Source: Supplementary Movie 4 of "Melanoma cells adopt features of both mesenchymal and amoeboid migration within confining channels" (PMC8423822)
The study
The authors load human melanoma A375-M2 cells into micro-fabricated PDMS channels (100 µm long, 8 µm high and wide, PDMS on all four sides) and film them to learn how they behave under 3D confinement. They vary the channel coating (fibronectin or BSA) and use drugs against Src family kinases or Arp2/3.

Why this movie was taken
It is the low-adhesion condition. The channel is coated with 1% BSA, which integrins do not bind, instead of fibronectin; no drug is mentioned. The cell is stained with a far red membrane dye. It is a single panel with the channel running vertically; the display appears to be inverted greyscale, with darker meaning more dye. The printed clock runs from 0 to 172 min over 44 frames, about 4 min apart. There is no scale bar, but the channel's nominal width is 8 µm. The label "BSA" is the coating.

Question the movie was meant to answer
In a confining channel whose walls do not support integrin adhesion, what does the cell surface do at each end, and does the cell change position over time, and how?

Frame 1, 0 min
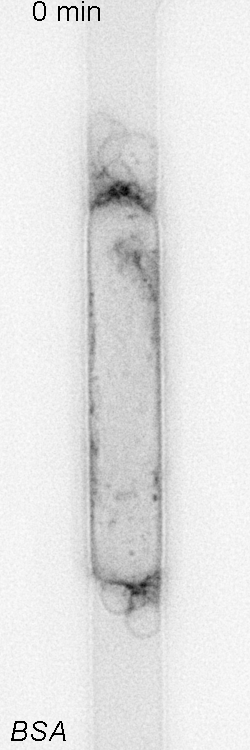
The A375-M2 melanoma cell plugs the channel, its plasma membrane pressed along both side walls over a body about 40 µm long, judging from the nominal 8 µm width. Both ends are blebbing: thin-walled, rounded blisters bulge beyond each end of the body, in a larger cluster at the upper end and as two or three smaller ones at the lower. In other work, blebs form when myosin II tension in the actin cortex pressurises the cytoplasm and membrane lifts off the cortex; a new cortex then assembles under the bleb and pulls it back. At the base of each cluster the membrane dye is dense, especially in an arched band at the upper end, which probably reflects folded or overlapping membrane from blebs old and new. The dye reports membrane, so actin and myosin are inferred. Patches inside the body may be endocytosed membrane or folds against the wall.

Migrating cells usually transmit force through integrins, but BSA offers these no ligand. Any movement would have to rely on friction, pushing against the walls or pressure-driven flow. The test is whether bleb activity becomes biased to one end and carries the body along. With blebs at both ends, a single frame cannot yet assign front and rear.

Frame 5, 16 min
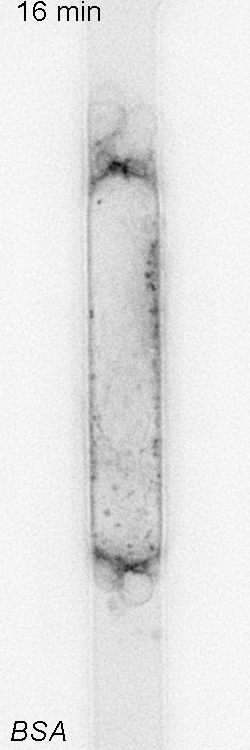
The cell as a whole has shifted along the channel without integrin ligand. In 16 min the base of the upper bleb cluster has moved about 3 µm and that of the lower cluster about 2.3 µm toward the upper end, roughly 10 µm per hour; about half of this falls in the last 4 min, so the movement is already uneven in time. Because the body keeps nearly the same length, it is translating rather than spreading or contracting, so the upper end is provisionally the front.

Both ends still bleb. The upper blebs change size and arrangement between frames, while rounded blebs also persist at the lower end, so the rear has not fallen quiet. The dense membrane at each base advances with the body.

Near the front, the internal membrane patch becomes a row of puncta along one wall, shifting slightly rearward as the cell advances. This could be rearward cortical or membrane flow, which could propel the cell through wall friction, but vesicle traffic would look similar. Passive drift from a pressure difference across this plug-like cell remains possible.

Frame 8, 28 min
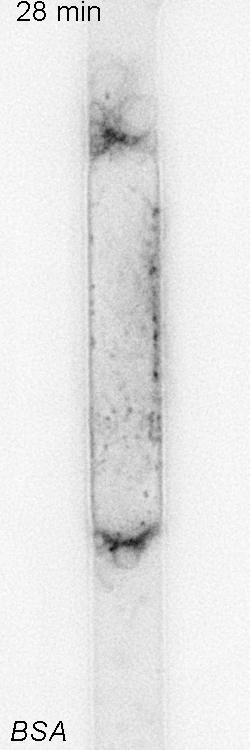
The cell keeps advancing without integrin ligand, and its bleb activity is becoming biased toward the leading end. The front base moves about 3-4 µm in 12 min and the rear base about 2 µm, both without a visible pause, so the body lengthens by roughly 1 µm as it translates. That slight mismatch hints at active extension at the front, but it does not exclude passive drift.

At the front, large blebs replace one another within about 4 min, and the dense base becomes lopsided and moves forward with them. This fits repeated bleb growth and retraction, with the base probably collecting folded membrane from collapsed blebs. Rear blebs shrink, but one still bulges at 28 min, so the rear is quieter rather than silent.

The leading edge of the wall puncta now keeps pace with the cell, which weakens my earlier reading of rearward flow. Scattered puncta near the rear have thinned while others lie farther forward, more suggestive of vesicle traffic, although individual puncta cannot be followed at this interval.

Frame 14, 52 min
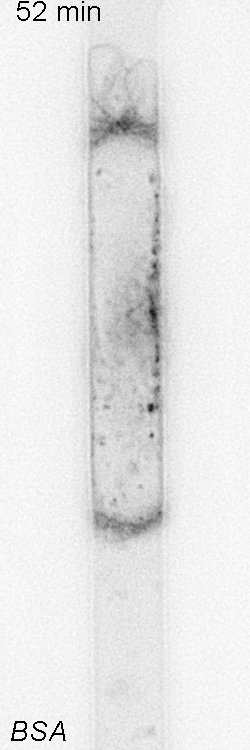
The cell stalls and then moves in a single step, so its migration on BSA is intermittent. From 28 to 48 min neither base makes net progress beyond about 1 µm of flicker. Between 48 and 52 min both bases move forward together, the front by about 2 µm and the rear by about 1.4 µm, with body length almost unchanged. The channel's flared mouth, just in view ahead of the cell, does not move by a comparable amount, so the stage did not shift; a sudden whole-cell slip against the walls or a pressure pulse could explain the step. The slight lengthening noted earlier was not sustained.

Throughout the stall, the front keeps remodelling large blebs, including two tall, side-by-side ones at 52 min. Front blebbing alone is therefore not enough to carry the body forward; probably the bleb volume must also be held and the rear released. Rear blebs recur through the stall, become faint by 48 min and are indistinct at 52 min, while the membrane band there fades by about a third as the front band holds its density, so this is not simple bleaching and strengthens the front bias.

Dyed membrane gathers mid-body beside the punctate wall, probably endocytic vesicles collecting, though surface folds remain possible.

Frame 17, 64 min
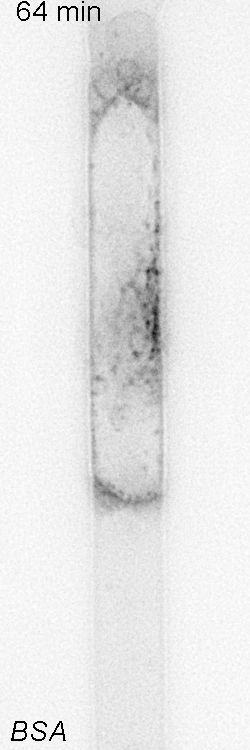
The cell resumes sustained migration without integrin ligand, so the 52 min step now looks like the start of a new advance rather than an isolated slip. The rear base retracts about 3 µm over 12 min, moving in every interval. The front is more episodic: it changes little from 56 to 60 min, then surges by 64 min, when a large bleb inflates more than 3 µm beyond the previous tips and the body front becomes a pointed dome. The two ends moving out of step suggests active extension and retraction, though pressure-driven drift remains possible.

As the front extends, its dense membrane base thins while the rear band persists, suggesting that folded membrane unfolds to supply the bleb and dome, with cytoplasm probably flowing in behind. No distinct rear bleb is visible; the rear is now a smooth cup, as contraction there might produce.

Rear puncta move forward, while the mid-body cluster stays nearly fixed against the channel, advancing only about 1 µm, and so lags both ends of the cell, reopening the possibility of rearward flow or wall drag.

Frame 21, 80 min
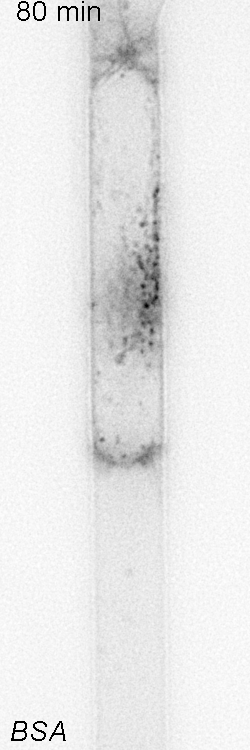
The cell makes a sustained advance without integrin ligand. Both ends of the body move about 4-5 µm in 16 min (roughly 16 µm per hour), slowly until 68 min and faster from then on, with body length nearly constant. Front extension and rear retraction therefore balance over this interval, although pressure-driven drift could do the same.

Front blebs keep rearranging, their walls converging on a dense midline knot that advances with the body. This knot is probably where neighbouring blebs meet and membrane folds together; its build-up during the advance argues against simple depletion of a folded reserve. Behind it, the pointed dome broadens into a rounded front. The bleb tips are leaving the field where the channel begins to flare, so they are reaching its mouth and their growth can no longer be fully judged.

The rear remains a dense cup without a distinct bleb, consistent with contraction there. From 76 min a faint strand trails from it along one wall, probably a membrane tether or retraction fibre, hinting at local non-integrin sticking.

The mid-body puncta advance only about 3 µm, less than either end, so they keep slipping rearward inside the moving cell. That keeps rearward flow or wall drag in play, although vesicle transport could do the same.

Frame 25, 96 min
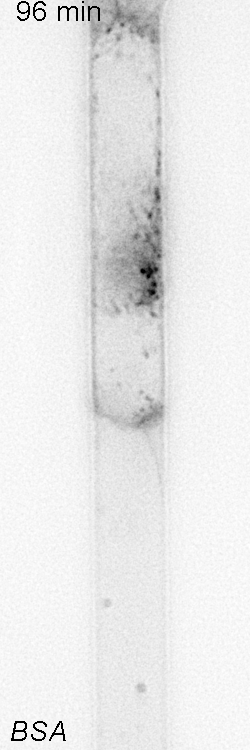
The cell keeps migrating without integrin ligand, again in pulses. Both ends of the body advance about 4-5 µm in 16 min, fastest between 84 and 88 min; the rear then nearly pauses until 92 min before moving again. Because body length hardly changes, front extension and rear retraction remain coupled, although pressure-driven drift is still possible.

At the front, now at the channel mouth, the converging bleb walls give way to a broader membrane base studded with puncta. Those puncta may be folded bleb membrane being internalised, but the visible bleb bases cannot show whether the tips beyond the field keep growing.

The rear stays a bleb-free cup, its dense membrane skewing toward the wall that carries the strand. The strand lengthens and by 96 min stands clear as a thin oblique line about 8 µm long; its far end stays almost where it was while the cup moves on, as expected of a membrane tether or retraction fibre held by the wall.

Mid-body puncta gather into fewer, denser clumps, consistent with endosomes clustering or fusing. The cluster advances about 4 µm, nearly keeping up with the body, so the rearward slip seen before has almost stopped.

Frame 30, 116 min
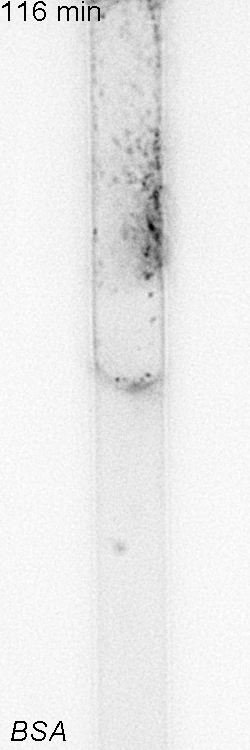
The cell keeps migrating without integrin ligand and its front passes out through the channel mouth while its rear slows. The front base crosses the flared end of the channel and leaves the field by 116 min, so the leading part is probably no longer gripped by four walls. The rear cup advances about 4 µm in 20 min (roughly 12 µm per hour), most of it before 108 min and well under 1 µm in the last 4 min. Neither front blebbing nor body length can be judged now, and coupling of the two ends can no longer be tested. Losing wall contact at the front could remove some of the traction that friction gave, though this is a guess.

The trailing strand is last distinct at 104 min, and the skewed rear membrane becomes a more centred cup by 116 min. Release of a local wall attachment, followed by even cortical tension, could do this. No rear bleb reappears.

The rear limit of the mid-body cluster moves forward about as far as the rear, so it still travels with the cell. Its dense clumps loosen and regroup between frames, so the earlier apparent fusion was more likely transient clustering. From 104 min, fine puncta populate the cytoplasm ahead of it, suggesting vesicles spreading forward, although a focus shift could also expose them.

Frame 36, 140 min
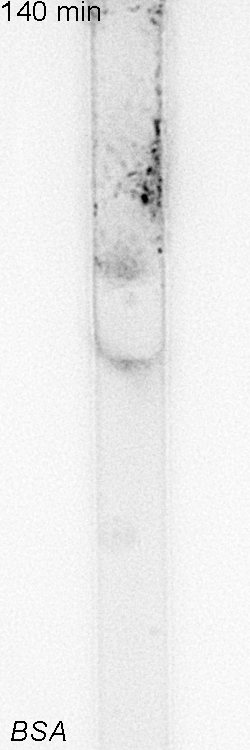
The cell still migrates without integrin ligand, but its rear keeps slowing. The rear cup advances only about 2.5 µm in 24 min (roughly 6 µm per hour, half the previous rate), in small increments without a clear surge or reversal. With the front already beyond the channel mouth, less of the cell can push or rub against the walls; weaker cortical contraction, greater wall friction on the part still inside or a falling pressure difference could each also cause this. I cannot tell whether the whole cell slows or its body stretches.

The rear stays rounded and free of blebs as its puncta fade, so it remains a smooth retracting end. Ahead of it, a vesicle-poor zone about 9-10 µm long moves along nearly unchanged, perhaps containing the nucleus, though no nuclear marker shows this.

The mid-body cluster condenses from a long wall-hugging streak into a compact group, some of it elongated inward by 136-140 min, suggesting endosomes gathering or tubulating. From 132 min, a blurred membrane patch develops behind it near the opposite wall, possibly out-of-focus vesicles or a surface fold.

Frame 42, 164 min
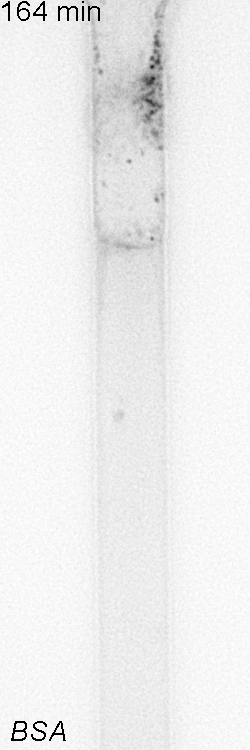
The cell breaks out of its slowdown, and its rear retracts faster than at any earlier point, still without integrin ligand. The rear cup barely moves until 144 min, creeps about 2-3 µm by 156 min, then advances about 3 µm by 160 min and nearly 8 µm in the last 4 min. As it speeds up, the cup flattens. From 156 to 164 min the length still inside the channel falls only from about 39 to 28 µm while the speed rises severalfold, so reduced wall friction alone is unlikely to explain it. A burst of rear contraction, sudden wall slip, flow of contents into the unconfined front beyond the mouth or fluid pressure from behind could each contribute. Whether the whole cell moved or only shortened is not visible.

At 144 min a small pointed projection, about 2 µm long, shows behind the cup and is gone by 148 min. The focus shifts in that frame, so it may be a brief bleb or a tether remnant seen in another plane, not renewed rear blebbing.

In the same plane the blurred patch resolves into a row of separate puncta, so it is probably out-of-focus vesicles rather than a fold. It later forms an oblique band that draws level with the main cluster by 160 min, and the cluster moves forward in the final burst, so the interior is carried along. Puncta now scatter through the former vesicle-poor zone, which weakens my suggestion that the nucleus lay there.

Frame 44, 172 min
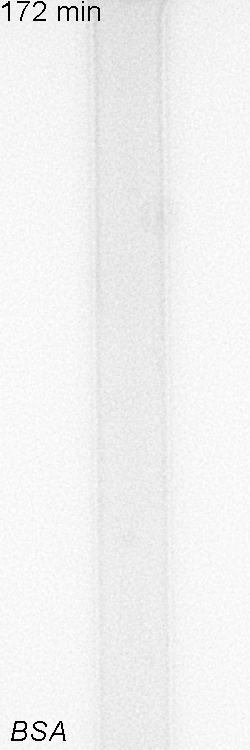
The cell pulls its last part out of the visible channel without integrin ligand. The rear cup advances about 26 µm between 164 and 168 min, over three times the previous interval's burst, and sits at the flared mouth that the front passed long before; by 172 min no cell remains in view. The visible body therefore left the channel as a whole, so the late rear retraction was not simply shortening around a stuck front.

Less wall contact during exit would lower friction and let cortical tension draw in the remaining rear quickly. Fluid pressure from behind could also eject it: a speck in the wake, if the same one, moves about 34 µm toward the exit by 168 min. That does not identify the driver, because fluid must follow a departing plug and runs fastest mid-channel.

The cell leaves no obvious membrane trail on the walls, consistent with weak adhesion. The movie shows front-biased blebbing with net translocation, but not that blebs alone powered it.

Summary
A melanoma cell plugging a channel without integrin ligand blebs at both ends, becomes front-biased and travels out as a unit. At 0 min, blebs bulge from both ends of a body about 42 µm long. In other work, myosin-driven cortical tension and pressure inflate such blebs (PMC3989058); here only membrane is labelled, so that mechanism is inferred. Rear blebs dwindle by 48-52 min, leaving a smooth cup, while front blebs keep rearranging over a dense, probably folded membrane base. The body stalls from 28 to 48 min and then advances in pulses. By 80 min both ends have moved about 15 µm with body length nearly constant, so front extension matches rear retraction. A thin strand trails from the rear to one wall from 76 to about 104 min. The front base passes the flared channel mouth and leaves view by 116 min. The rear slows to about 6 µm per hour by 140 min, then accelerates from 156 min. It covers about 26 µm between 164 and 168 min, and the cell is gone by 172 min.

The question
Partly answered. The front surface repeatedly forms and rearranges large blebs, whereas the rear changes from blebbing to a bleb-free, retracting cup (compare 0, 52 and 80 min). The cell clearly changes position: both ends advance together through 80-96 min, the rear continues at 140 min, and the channel is empty at 172 min. The channel mouth stays in place, so this is not stage drift. How the cell moves is less certain. Front-biased blebbing with rear contraction and non-integrin wall friction fits, and BSA walls do give more friction than a PEG coating (PMC12019219), but blebbing also continued during the 28-48 min stall. Pressure-driven drift remains possible, especially during the final exit. Front behaviour after about 112 min is unseen. One cell cannot isolate the coating's effect: the study's untreated fibronectin movies use a paxillin label, and a dasatinib-treated cell on fibronectin also blebs at both ends and travels.

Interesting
First, the rear stops blebbing while the cell continues to move. A thicker or better membrane-anchored rear cortex could suppress blebs and stabilise polarity; in monocytes in channels, movement goes with high myosin at a curved rear and small blebs at the front (PMC11068741). The loss of blebs is clear; the cause is a guess. Imaging myosin II, actin and ezrin, then locally relaxing the rear cortex, would test it.

Second, dense membrane stays at the front base and thins during the 64 min surge, yet builds into a knot by 80 min. It may be a folded reserve that blebs draw on and refill. Confidence is moderate for folding, low for supply. Electron microscopy, membrane photobleaching and tension probes could distinguish folds from vesicles.

Third, puncta gather mid-body along one wall and travel with the cell, but slip about 3 µm rearward within it between 52 and 80 min, just as sustained migration begins. They may be endosomes recycling bleb membrane, dragged by rearward flow or wall friction, though surface folds are possible; confidence is low. Rab5 and Rab11 markers, a nuclear dye and faster 3D imaging, with endocytosis blocked, would show their identity and whether migration needs them.

